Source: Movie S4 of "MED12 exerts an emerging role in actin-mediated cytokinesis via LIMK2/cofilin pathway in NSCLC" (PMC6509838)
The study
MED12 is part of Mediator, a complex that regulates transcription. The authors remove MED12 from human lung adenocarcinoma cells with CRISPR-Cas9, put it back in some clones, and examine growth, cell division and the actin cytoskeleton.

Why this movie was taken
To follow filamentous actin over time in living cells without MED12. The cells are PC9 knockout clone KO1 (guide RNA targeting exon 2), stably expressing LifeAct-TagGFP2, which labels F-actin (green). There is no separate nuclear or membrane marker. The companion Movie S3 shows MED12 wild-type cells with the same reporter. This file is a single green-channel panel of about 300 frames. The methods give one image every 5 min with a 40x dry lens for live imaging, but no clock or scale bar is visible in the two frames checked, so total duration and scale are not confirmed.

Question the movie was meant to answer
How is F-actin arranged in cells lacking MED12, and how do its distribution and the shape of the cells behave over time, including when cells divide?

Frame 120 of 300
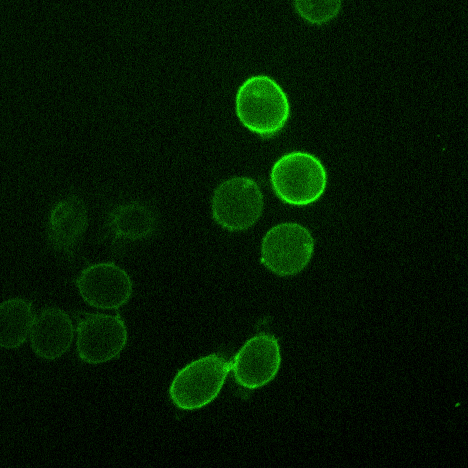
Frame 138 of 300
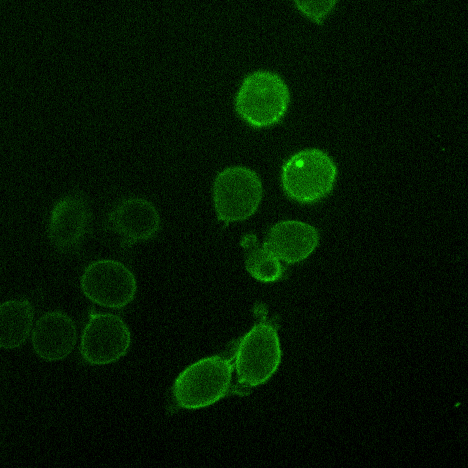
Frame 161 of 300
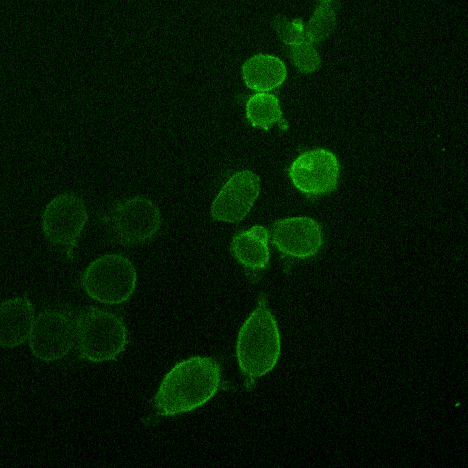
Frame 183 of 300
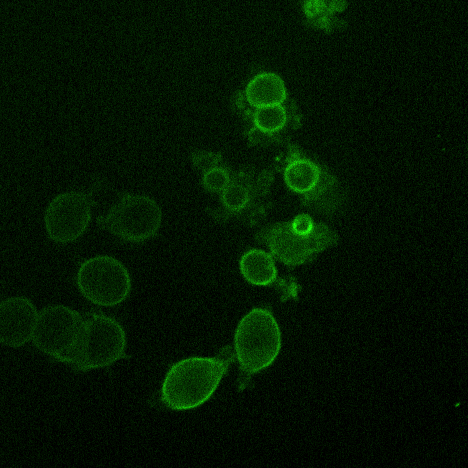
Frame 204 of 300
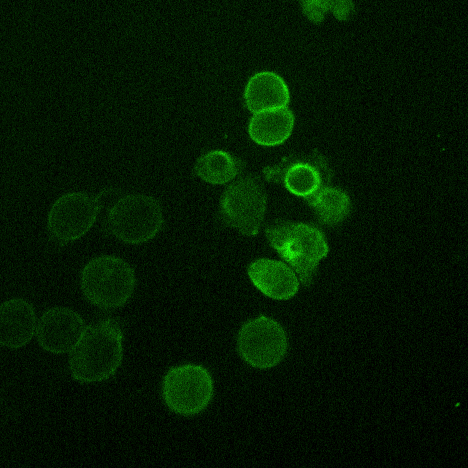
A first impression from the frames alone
Long, variable mitotic rounding that is shortest in the cells dividing late. Earlier measurements gave 15-47 frames between stepwise rounding and cleavage, against 6-7 frames in two wild-type sisters of Movie S3, while cleavage itself takes only a few frames. The long waits belong to early cluster cells (about 23, 36 and 47 frames). The crawling partners wait 17 and 19 frames and a dim cell about 15. A simple cumulative phototoxic effect would predict the opposite trend. Reporter brightness does not explain it either, because the longest wait is in the fairly dim oval cell. Inference: MED12 loss may delay spindle assembly or checkpoint satisfaction, with differences between lineages or neighbourhoods. The wild-type sample is tiny and the frame interval is unconfirmed.

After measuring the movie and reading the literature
Slow entry-to-cleavage in labelled MED12-knockout cells
In one actin-reporter movie, 8 of 8 timed cancer cells lacking MED12 stayed round for about 1.3 to 4 hours before splitting, but 8 of 8 cells of the same clone followed in a bright-field movie split within 2-4 frames of rounding, so the wait cannot be put down to loss of MED12 alone; its cause is untested.

What cannot be tested here comes first: no movie compares labelled and unlabelled wild-type and knockout cells in one session, no chromosome marker is present and laser dose is unknown. Timings are seen; causes are inferred.

A cell entering mitosis rounds up, dissolves its nuclear envelope, aligns its chromosomes and cleaves. The first reader proposed that MED12-null cells wait abnormally long, least in those dividing late.

The wait is real in Movie S4, 8 of 8 timed cells in one field. In 5 of 8 a sharp step, with the cortical ring dimming and the interior filling within one or two frames, marks entry; I infer envelope breakdown. From this step, or from rounding, the waits are 22, 46, 35, 34, 17, 19, 27 and about 16 frames. Two wild-type sisters in Movie S3 wait 6-7 frames; a third wild-type cell stays round while leaving the field and cannot be scored. Fig. 6c time labels fit about 5 min per frame in both movies, giving about 80-230 min against 30-35. There is no duplicated frame or visible splice.

The trend is not upheld. One late dim cell waits 27 frames and a probable edge cell about 44. Entry time against wait has the claimed sign but is not significant (rho -0.62, p=0.10; -0.37, p=0.33 with the edge cell). The right cell also rounds about 30 frames before its entry step.

The strongest evidence against a direct MED12 effect is Movie S2, the same clone in bright field: 8 of 8 divisions followed frame by frame take 2-4 frames from round to cleaving. A wider search showed no intact cell waiting more than about six frames, but was not exhaustive. Fig. 4c suggests 8-10 min per frame there, so about 20-40 min at most for the eight. That excludes hours-long waits as a general property of the clone, not a smaller delay.

S4 differs in reporter, light and session. Blue light prolongs mitosis in other cells (PMC10620154), though by only about 9 min. Against this reading, labelled wild-type sisters divided promptly after 200 frames, signal loss shows no clear dose difference, and waits follow neither brightness nor elapsed imaging time significantly. A knockout-by-stress interaction, a peculiar labelled subline and a session effect all remain open.

The source paper reports bridge failure, not this interval, and searches returned no mitotic delay after MED12 loss. What remains is a real feature of eight cells in one recording, with its genetic interpretation unsupported.

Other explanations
1. MED12 loss by itself delays spindle assembly or checkpoint satisfaction: about 10%. For: 8 KO cells at 16-46 frames against 2 WT at 6-7 with the same reporter and interval. Against: 8 of 8 KO1 divisions in S2 take 2-4 frames. Fig. 4b's KO cell, round at 0 m and cleaved at 40 m, against WT 15 m, leaves room for a delay of tens of minutes, not hours.
2. KO1 x light/LifeAct interaction: about 18%, counted within the 65%. For: only KO1 with reporter is slow. Against: separate sessions, one field each, two WT cells, dose unknown; never tested.
3. Labelled subline, patch or session effect (for example tetraploid cells): about 20%. For: uneven division of the bottom cell, blebbing at exit, multinucleation in the paper. Against: separate groups in the field are all slow; two large cells in S2 are prompt.
4. Rounding long before mitosis, or a timing artefact: about 5% together. True of shape in the right cell, but its interior step still gives 34 frames; figure times fit 5 min in S3 and S4, no splice.

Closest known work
Nearest opened: PMC10620154. 488 nm light prolongs NEBD-to-segregation in RPE1 and BJ-5ta cells. Same: green-reporter imaging, delay between entry and anaphase. Differs: about 19.8 against 28.8 min rather than hours; later entrants slower, whereas S4 has no significant trend, with the opposite sign. Left as new: only that 8 KO1 LifeAct cells in one field waited hours while the same clone in bright field did not; the cause is not shown.
PMC8718804 (abstract only): mitotic delay not a sensitive readout of low blue light in PC3 cells.
PMC6509838 (source; passages and Figs 4 and 6): bridge and abscission failure, no pre-cleavage timing.
Title/abstract searches on MED12 or CDK8/Mediator with mitotic duration or spindle checkpoint returned no report of mitotic delay on MED12 loss.

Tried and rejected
Axis ratio as the only entry mark: fails for the right cell and the always-round dim cell. Automatic tracking of the lower dim, edge and touching WT cells was unreliable, so those times are by eye. The interior step is weak in the oval and bottom cells and not detected in WT, so the KO and WT clocks are not identical (step or rounding against rounding). The first Hough search in S2 excluded tracks over 14 frames and could hide long waits; repeated without that cut, it still returned many interphase nuclei and missed at least one known mitosis. The bright S3 cell is still round at about 276 while leaving the field, dark centre retained; a mitotic wait can be neither scored nor excluded. Brightness and entry-time trends not significant. The fused dim cell was only partly shown in the late strip and not scored.

